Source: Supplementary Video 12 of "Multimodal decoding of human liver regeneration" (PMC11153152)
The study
The authors profile healthy and acutely failing human livers, and use mice given an overdose of acetaminophen (APAP), which kills hepatocytes around the central veins, to study how the liver repairs itself.

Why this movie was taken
It is one of several close-up intravital films of hepatocytes in injured liver, taken in the 36-42 h window after APAP. The mouse is a Hep;tdTomato reporter: AAV8.TBG.Cre switches on cytoplasmic tdTomato in hepatocytes (red); other cells carry no label. The liver of the anaesthetised mouse is exposed, held against a coverslip by gentle vacuum and imaged by multiphoton microscopy. Single panel; the printed label "Necrotic region" is at upper left. White arrowheads were added by the authors and mark places to watch. Scale bar 5 µm. The printed clock runs from 0:00:00 to about 0:19:56 (read as h:mm:ss); the Methods describe z-stacks every 10 min for 6 h, so the frame interval of this clip is uncertain.

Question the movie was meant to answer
What do hepatocytes bordering the necrotic region do over time, in shape, edge and position?

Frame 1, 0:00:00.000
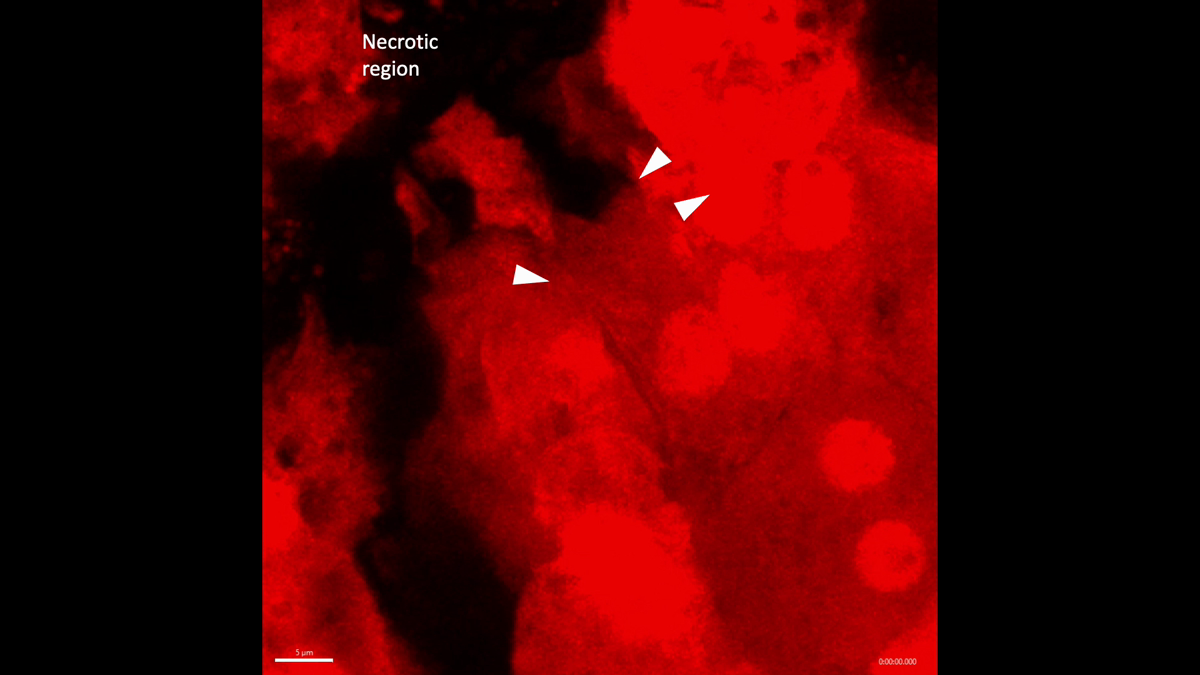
Hepatocytes normally form plates of polygonal, largely stationary epithelial cells, joined to neighbours around bile canaliculi and facing blood-filled sinusoids. Around the central vein they carry the most CYP2E1, which converts APAP into a reactive metabolite; once glutathione runs out, mitochondria fail and these cells die by necrosis. Survivors must restore both the cell mass and the integrity of the sheet. The film asks whether hepatocytes at the lesion edge reshape and move into the damaged area, and not only divide.

Here, 36-42 h after overdose, a hepatocyte sheet borders the necrotic region. Away from the lesion the cells look intact: tdTomato fills the cytoplasm and collects in smooth, round nuclei about 6 µm across, some paired as expected of binucleate hepatocytes, and thin unlabelled seams mark some cell borders. Toward the lesion this order breaks down into angular, ragged tdTomato-positive pieces, which could be processes of living cells or remnants of dying ones. The unlabelled gaps between may hold sinusoids, debris or infiltrating leukocytes, none of which this reporter shows. Very different tdTomato levels help separate neighbouring cells, but probably reflect unequal reporter content or cell thickness more than health. One frame cannot show whether any edge is advancing.

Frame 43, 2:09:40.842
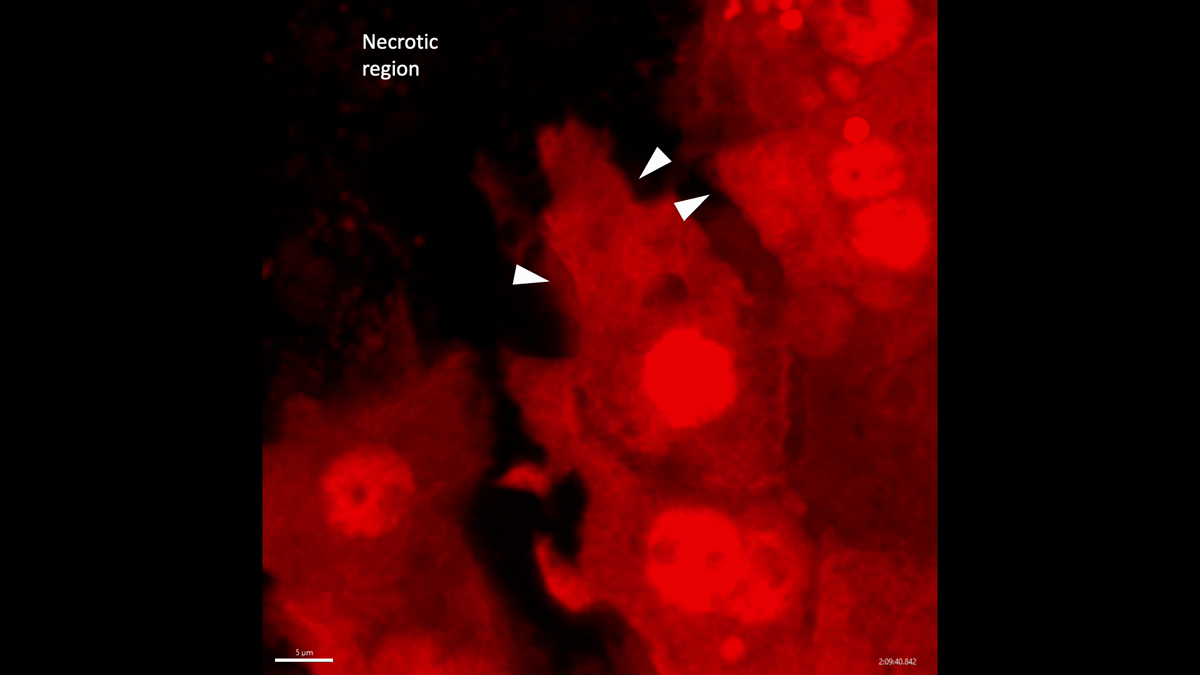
The hepatocyte at the lesion edge looks like a living cell with a ragged free margin rather than a dying remnant. The piece that looked detached became continuous, by about 50-60 min, with the cytoplasm around a rounded nucleus, so the process reading of my earlier note now looks better than the remnant one. Much of this joining, though, may be the optical plane shifting through the tissue, since other nuclei left and entered view in the first 50 min.

Between about 1 h and 1.5 h, the cell's flank seems to widen by several micrometres toward its neighbour, leaving only a narrow strip of dimmer cell between them, then nearly stops. A plane still changing depth could supply part of this, so it is not yet clear evidence of spreading. The toothed front resembles a ruffling, actin-driven lamellipodium, but actin is unlabelled and frames 10 min apart are too far apart to show ruffling. The tip stays about 22-23 µm from the nucleus and neither advances into the necrotic region, so no migration of the cell body is visible. No division is visible.

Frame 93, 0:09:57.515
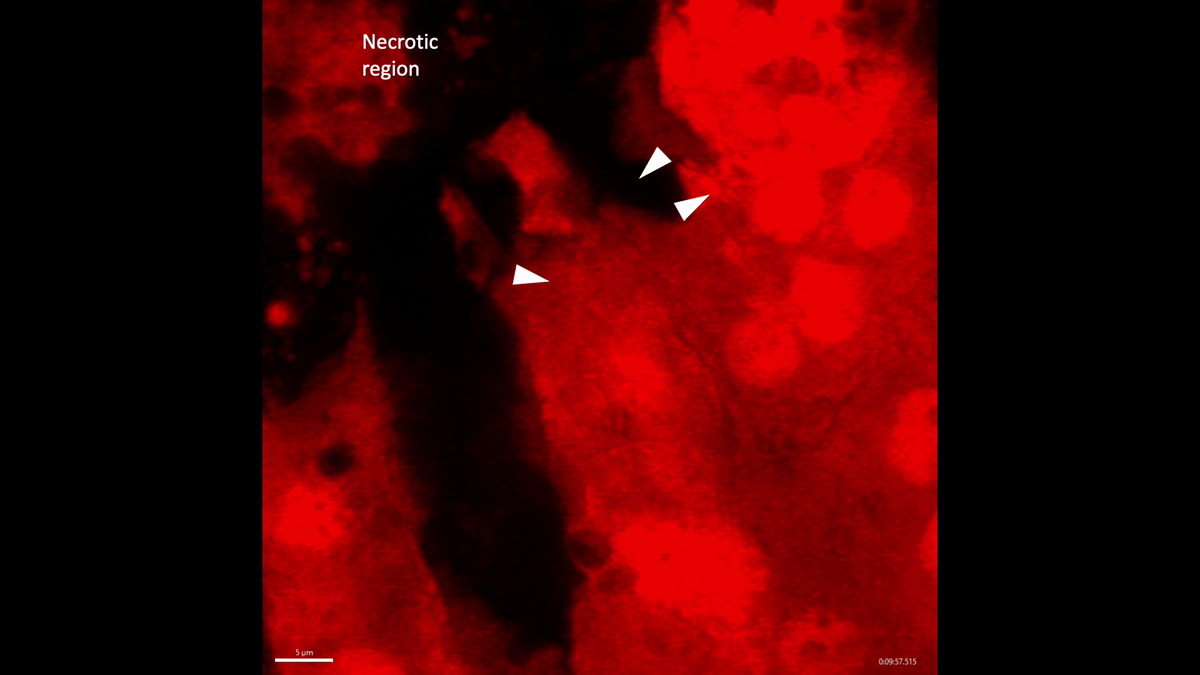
The edge hepatocyte holds its ground rather than closing the gap. After the apparent sideways widening, its nucleus and neighbouring nuclei stay nearly in place to about 4 h 39 min: the nucleus keeps close to 30 µm from the nucleus across the channel, and the cell's flanks shift only a micrometre or two, back and forth. The dark notch and the strip of dimmer cell beside its neighbour remain, so no contact is restored. Between about 2 h 10 min and 3 h 20 min the tip toward the necrotic region becomes a rounded knob about 4 µm wide, which later flattens. It stays joined to the cell by a dim bridge, so a process bending out of focus or a long-lived bulge fits better than a pinched-off fragment. Adhesion to neighbours or matrix may hold the cell body still, though neither is labelled. tdTomato dims in all cells together, suggesting bleaching more than death.

The clock then restarts, so the bright, wide-gapped scene is an early time point replayed, not retraction or recovery. No division is visible.

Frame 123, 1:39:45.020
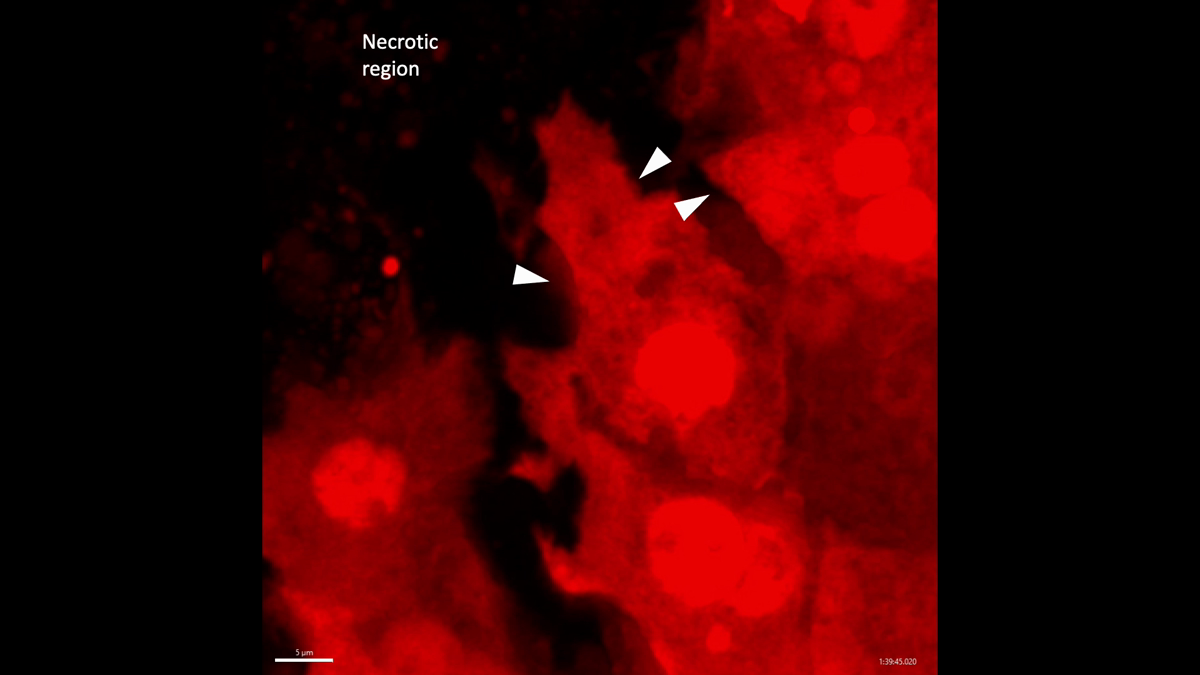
The edge hepatocyte seems to widen sideways again because this is the same cell replayed, so it adds no second event, only a chance to check the first. Between 0:50 and 1:20 its short-toothed flank approaches its brighter neighbour, then almost stops by 1:40. The cell's nucleus, its tip and the nucleus of the hepatocyte across the dark channel all shift about 2-3 µm, so that part is tissue drift. About 3 µm of apparent flank advance remains, but this removes only sideways drift; a change in depth could still supply much of it. If real, roughly 0.1 µm/min would be slow protrusion by an anchored cell, probably driven by actin.

A dim round spot at the flank at 1:00 is ringed by cytoplasm at 1:20 and fainter at 1:40. It could be a lipid droplet or vacuole, or a pocket the front flowed around. Below, another hepatocyte shows hooked processes in the channel by 1:20, so reshaping may not be limited to one cell, though changing focus could also reveal them.

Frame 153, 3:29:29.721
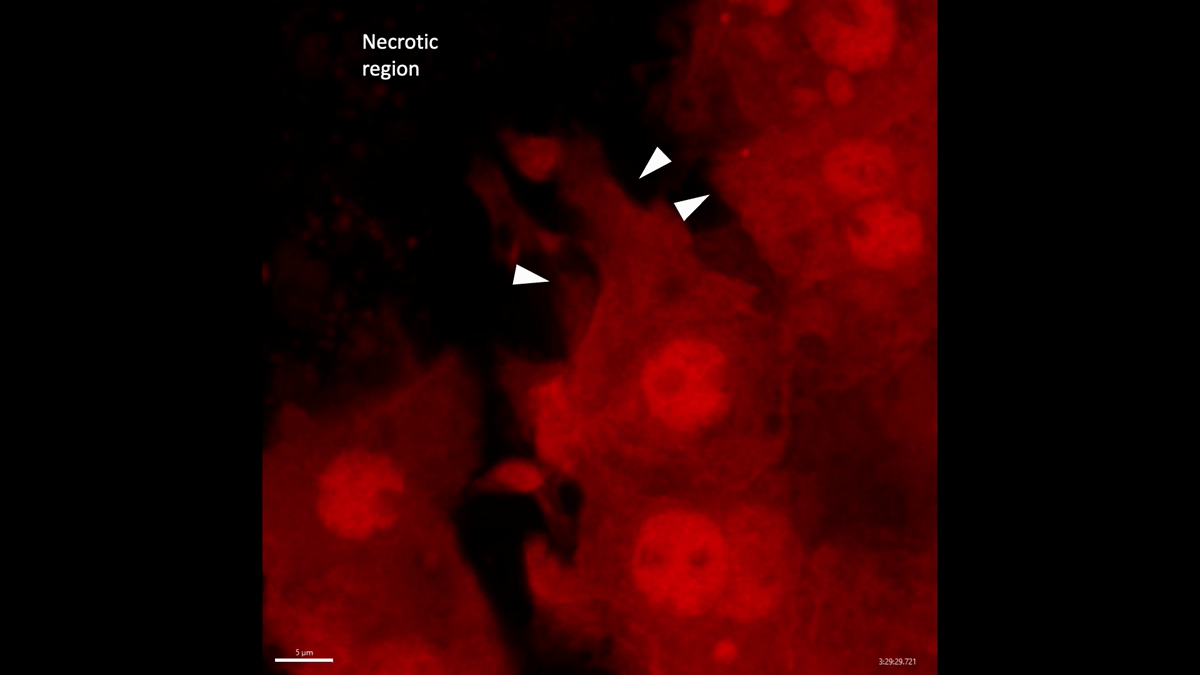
The edge hepatocyte is remodelling its two sides differently while its body stays anchored, a pattern that my earlier "holds its ground" missed in this replayed stretch. Its nucleus shifts by only about 1 µm. The flank toward the neighbour sharpens after about 2:10 into a pointed process that still reaches over the dimmer strip at 3:29. The flank facing the dark pocket, by contrast, stays put until about 3:00, then turns smooth and concave and moves inward by about 2 µm. Actomyosin tension could draw such an edge in, but the dim veil left outside it could equally be thin cytoplasm tilting out of focus.

Below, another hepatocyte's process extends across the channel by 2:10 and stays, nearly meeting the hepatocyte opposite, which supports reshaping by more than one cell. As tdTomato dims, nuclei reveal dark spots, probably nucleoli. They remain round and uncondensed, arguing against death or mitosis. The cytoplasmic spot persists to 3:20, favouring a vacuole or lipid droplet.

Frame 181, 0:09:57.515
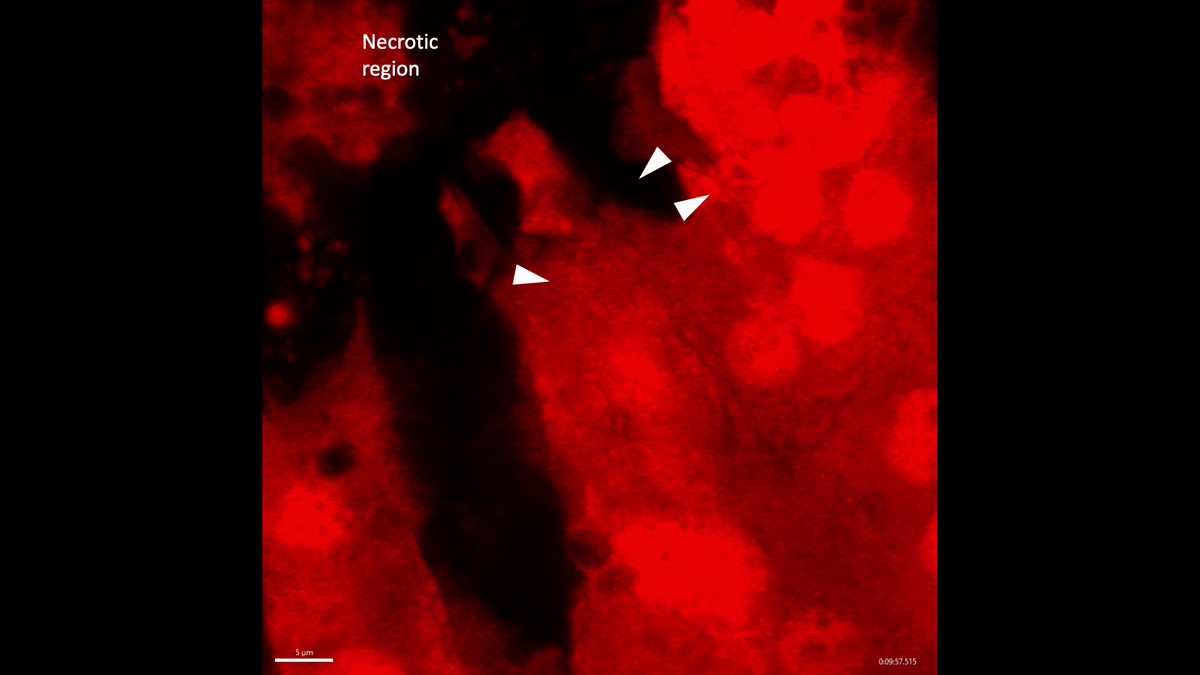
The edge hepatocyte loses its asymmetry without changing place, so its two margins are fluctuating rather than advancing. The pointed process over the dimmer strip blunts by 3:59 and its outline is lost as the cells dim by 4:39. The flank facing the dark pocket moves back out by about 2 µm, most of it by 4:09, while the nucleus shifts by only about 1 µm, so the inward pull did not last. Protrusion balanced by actomyosin contraction could cause it, but so could a small change in focus.

The process across the lower channel stays, so that contact, if it is one, outlasts the flank's excursions. The cytoplasmic spot also persists, again favouring a vacuole or lipid droplet. A compact tdTomato-dense body beside a nucleus in the neighbour, barely visible at 3:29, is back in view by 3:39 and bright from 3:59. A similar body has sat there since about 1:30, so this is more probably an inclusion or engulfed fragment moving through the plane than a new arrival. No nucleus condenses or divides.

The clock then restarts, so the reopened wide channel is the early scene again, not retraction.

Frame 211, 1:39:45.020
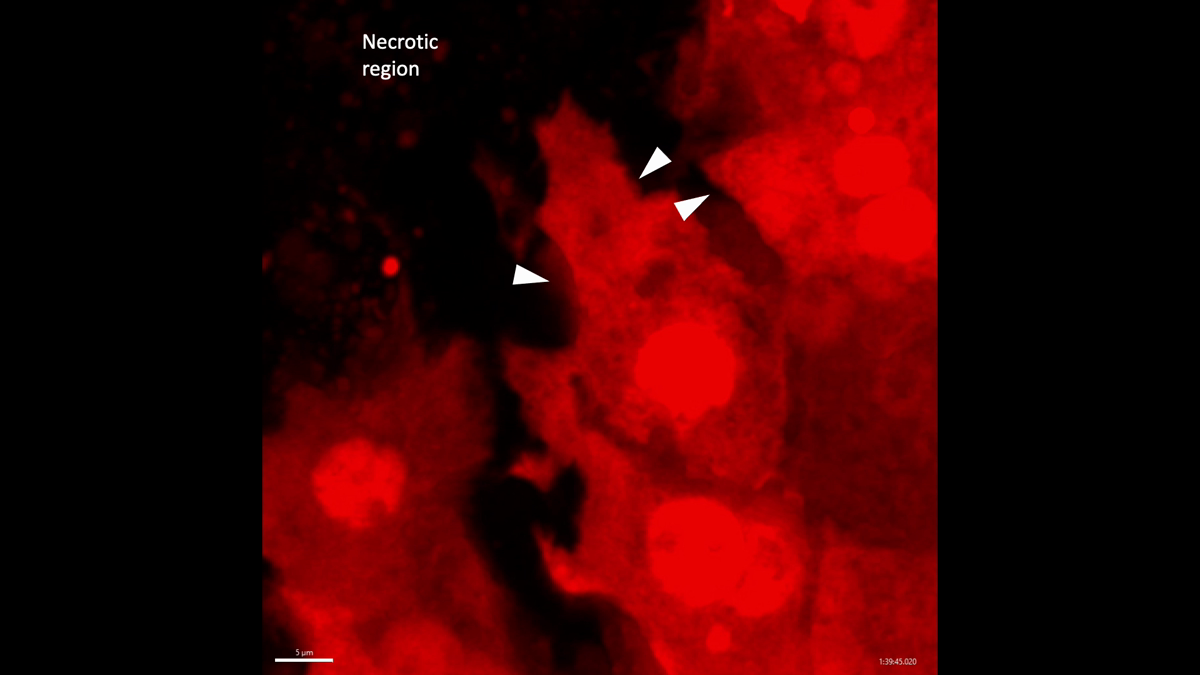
The edge hepatocyte is the same cell in the same early stretch, replayed a third time, so no new cell behaviour begins. Its nucleus does offer a test of the apparent spreading. Between 1:00 and 1:20, as the toothed flank appears to push over the dimmer cell, the nuclear profile widens from about 6.5 to at least 8.5 µm; after 1:20 both nearly stop. The dimmer hepatocyte's nuclei fade over the same period. A nucleus could swell, but an optical plane sinking toward its middle explains all three changes better, probably because the hepatocytes overlap along a sloping boundary.

Sideways drift was removed from the roughly 3 µm of apparent flank advance, but drift in depth was not, so the real protrusion may be much smaller. The ragged, toothed margin and the hooked processes of the cell below still show irregular free edges, consistent with remodelling, but they do not establish directed migration. The nuclei stay smooth and round, with no division.

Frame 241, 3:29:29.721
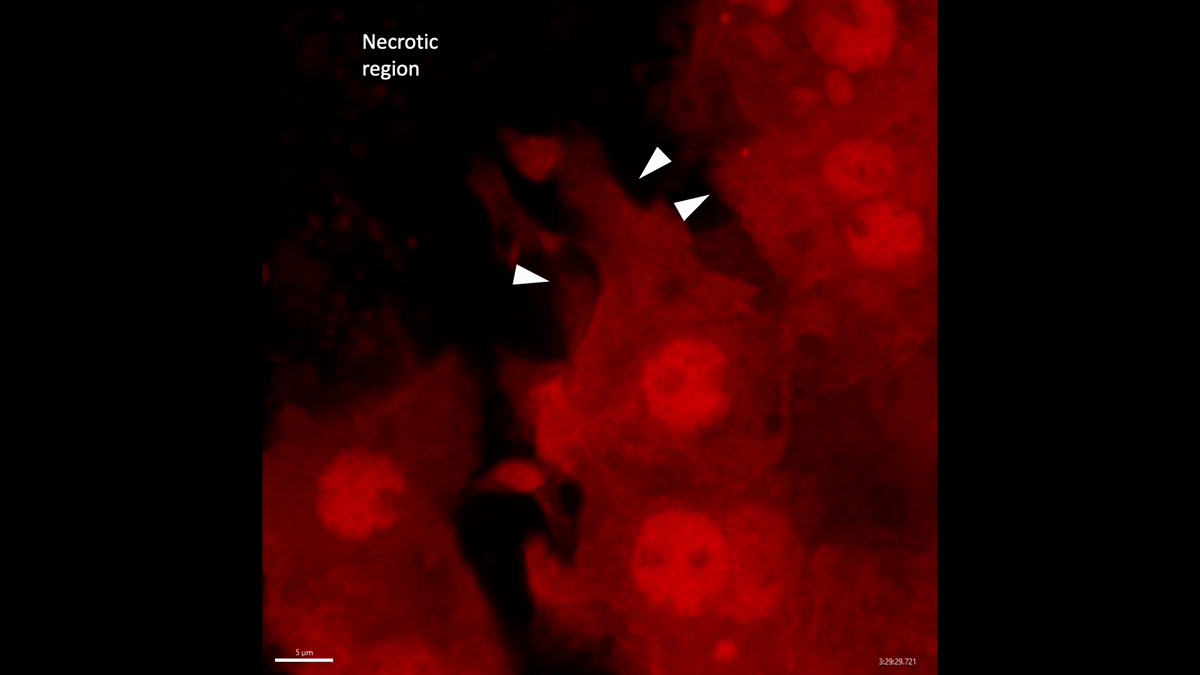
The edge hepatocyte remodels its margin around an anchored nucleus; this is the same stretch replayed, so the gain is a depth check. The pointed process over the dimmer strip sharpens between about 2:20 and 2:40, and the flank facing the dark pocket turns concave between 3:00 and 3:29. The nucleus narrows slightly in both intervals: its mean diameter falls by roughly 5%, from about 8.2 to 7.8 µm and then from 7.9 to 7.6 µm. The nuclear profile therefore cannot mark one change as real and the other as a shift of plane. Both could be modest local reshaping, probably actin-driven at the process and actomyosin-driven at the flank, with some contribution from depth.

A denser tdTomato lobe appears below that flank, beside the channel, by 3:20 and stands out at 3:29 although the cells dim overall. It could be cytoplasm gathering as the flank draws in, or overlapping cytoplasm entering the plane. Toward the necrotic region, the tip becomes a knob and does not advance.

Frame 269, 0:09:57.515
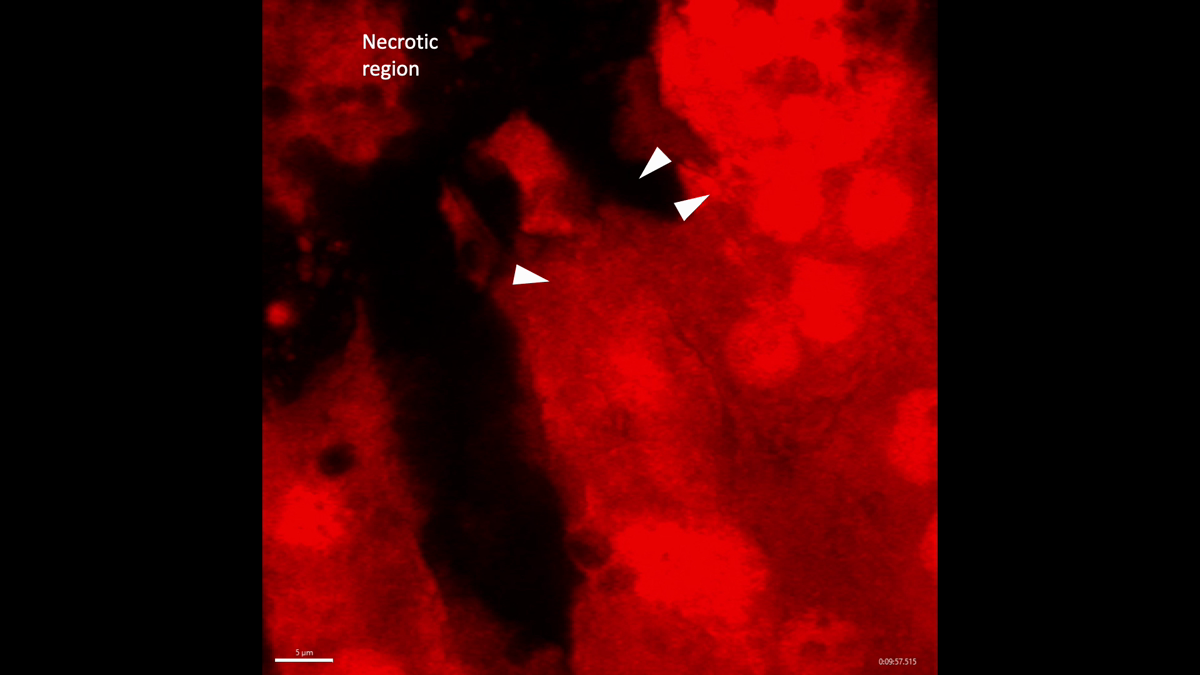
The edge hepatocyte keeps its position while its margins subside. This is the late stretch replayed, and the nucleus again serves as a depth check. The pointed process over the dimmer strip is already blunter by 3:59, while the nucleus is still crisp and its diameter stays at 7.6-7.9 µm to the end, so a real partial retraction is plausible. The flank facing the dark pocket makes most of its outward return by 4:09, while nuclear detail is still clear; only afterwards does that detail fade. The thin veil outside the flank hardly moves, so thick cytoplasm may be refilling a flap whose free edge stays put.

The dense lobe beside the channel fills a dim veil already present at 3:29, so it could be overlapping cytoplasm entering the plane or the same flap thickening. The process across the channel remains, leaving gaps around it. The neighbour's round dense body, about 1.5 µm wide, brightens again after 3:29 and persists to 4:39 as the cells dim, favouring an inclusion or engulfed fragment over a passing particle. No nucleus condenses or divides.

The clock then restarts, so the wide channel is the early scene again.

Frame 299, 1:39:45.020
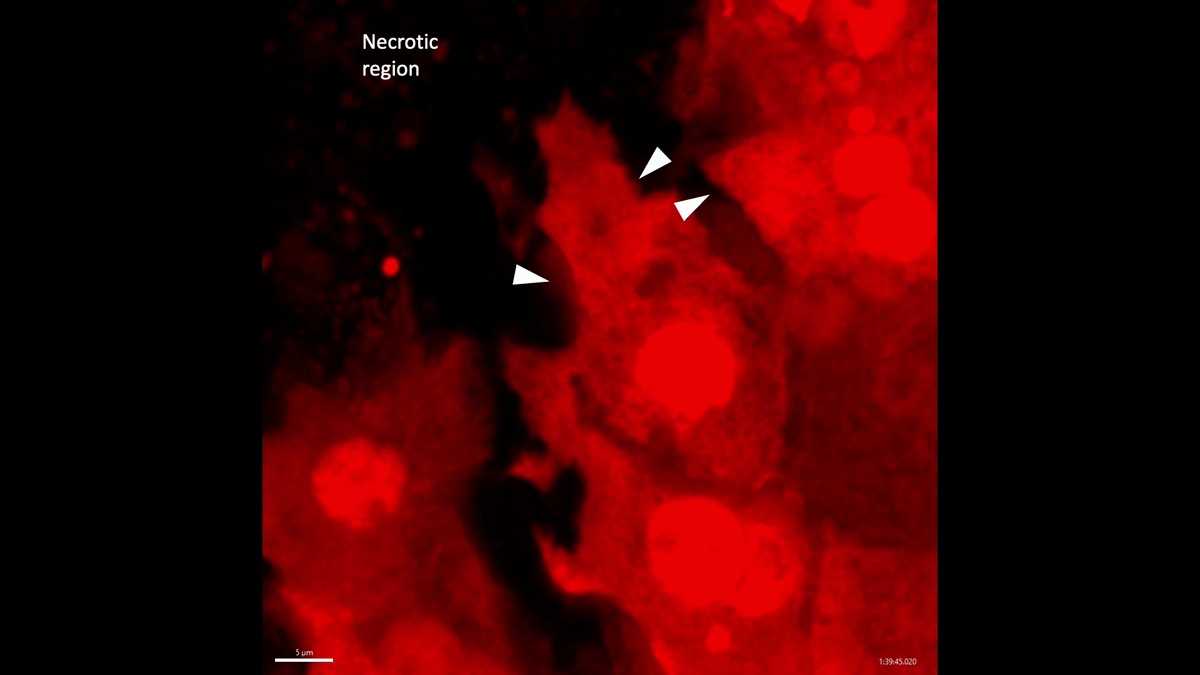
The edge hepatocyte shows nothing new, because this is the same early stretch replayed, but its neighbour's border now helps in reading it. Between 1:00 and 1:20, as the toothed flank seems to spread and the nuclear profile widens, the brighter neighbour's blunt corner also becomes a long oblique edge. Both margins of the dimmer strip therefore change together. That fits an optical plane sinking through sloping, overlapping hepatocytes better than one cell crawling, although modest protrusion could be hidden within it. The strip stays open at 1:40, so no contact is restored.

The tip facing the necrotic region shifts about as far as the nucleus across the channel, so it does not advance. The round spot shrinks from about 3.5 to 2.5 µm between 1:20 and 1:40 while the nucleus hardly changes. A vacuole or droplet moving out of the plane, or a pocket between the cells narrowing, could explain this. No cell divides.

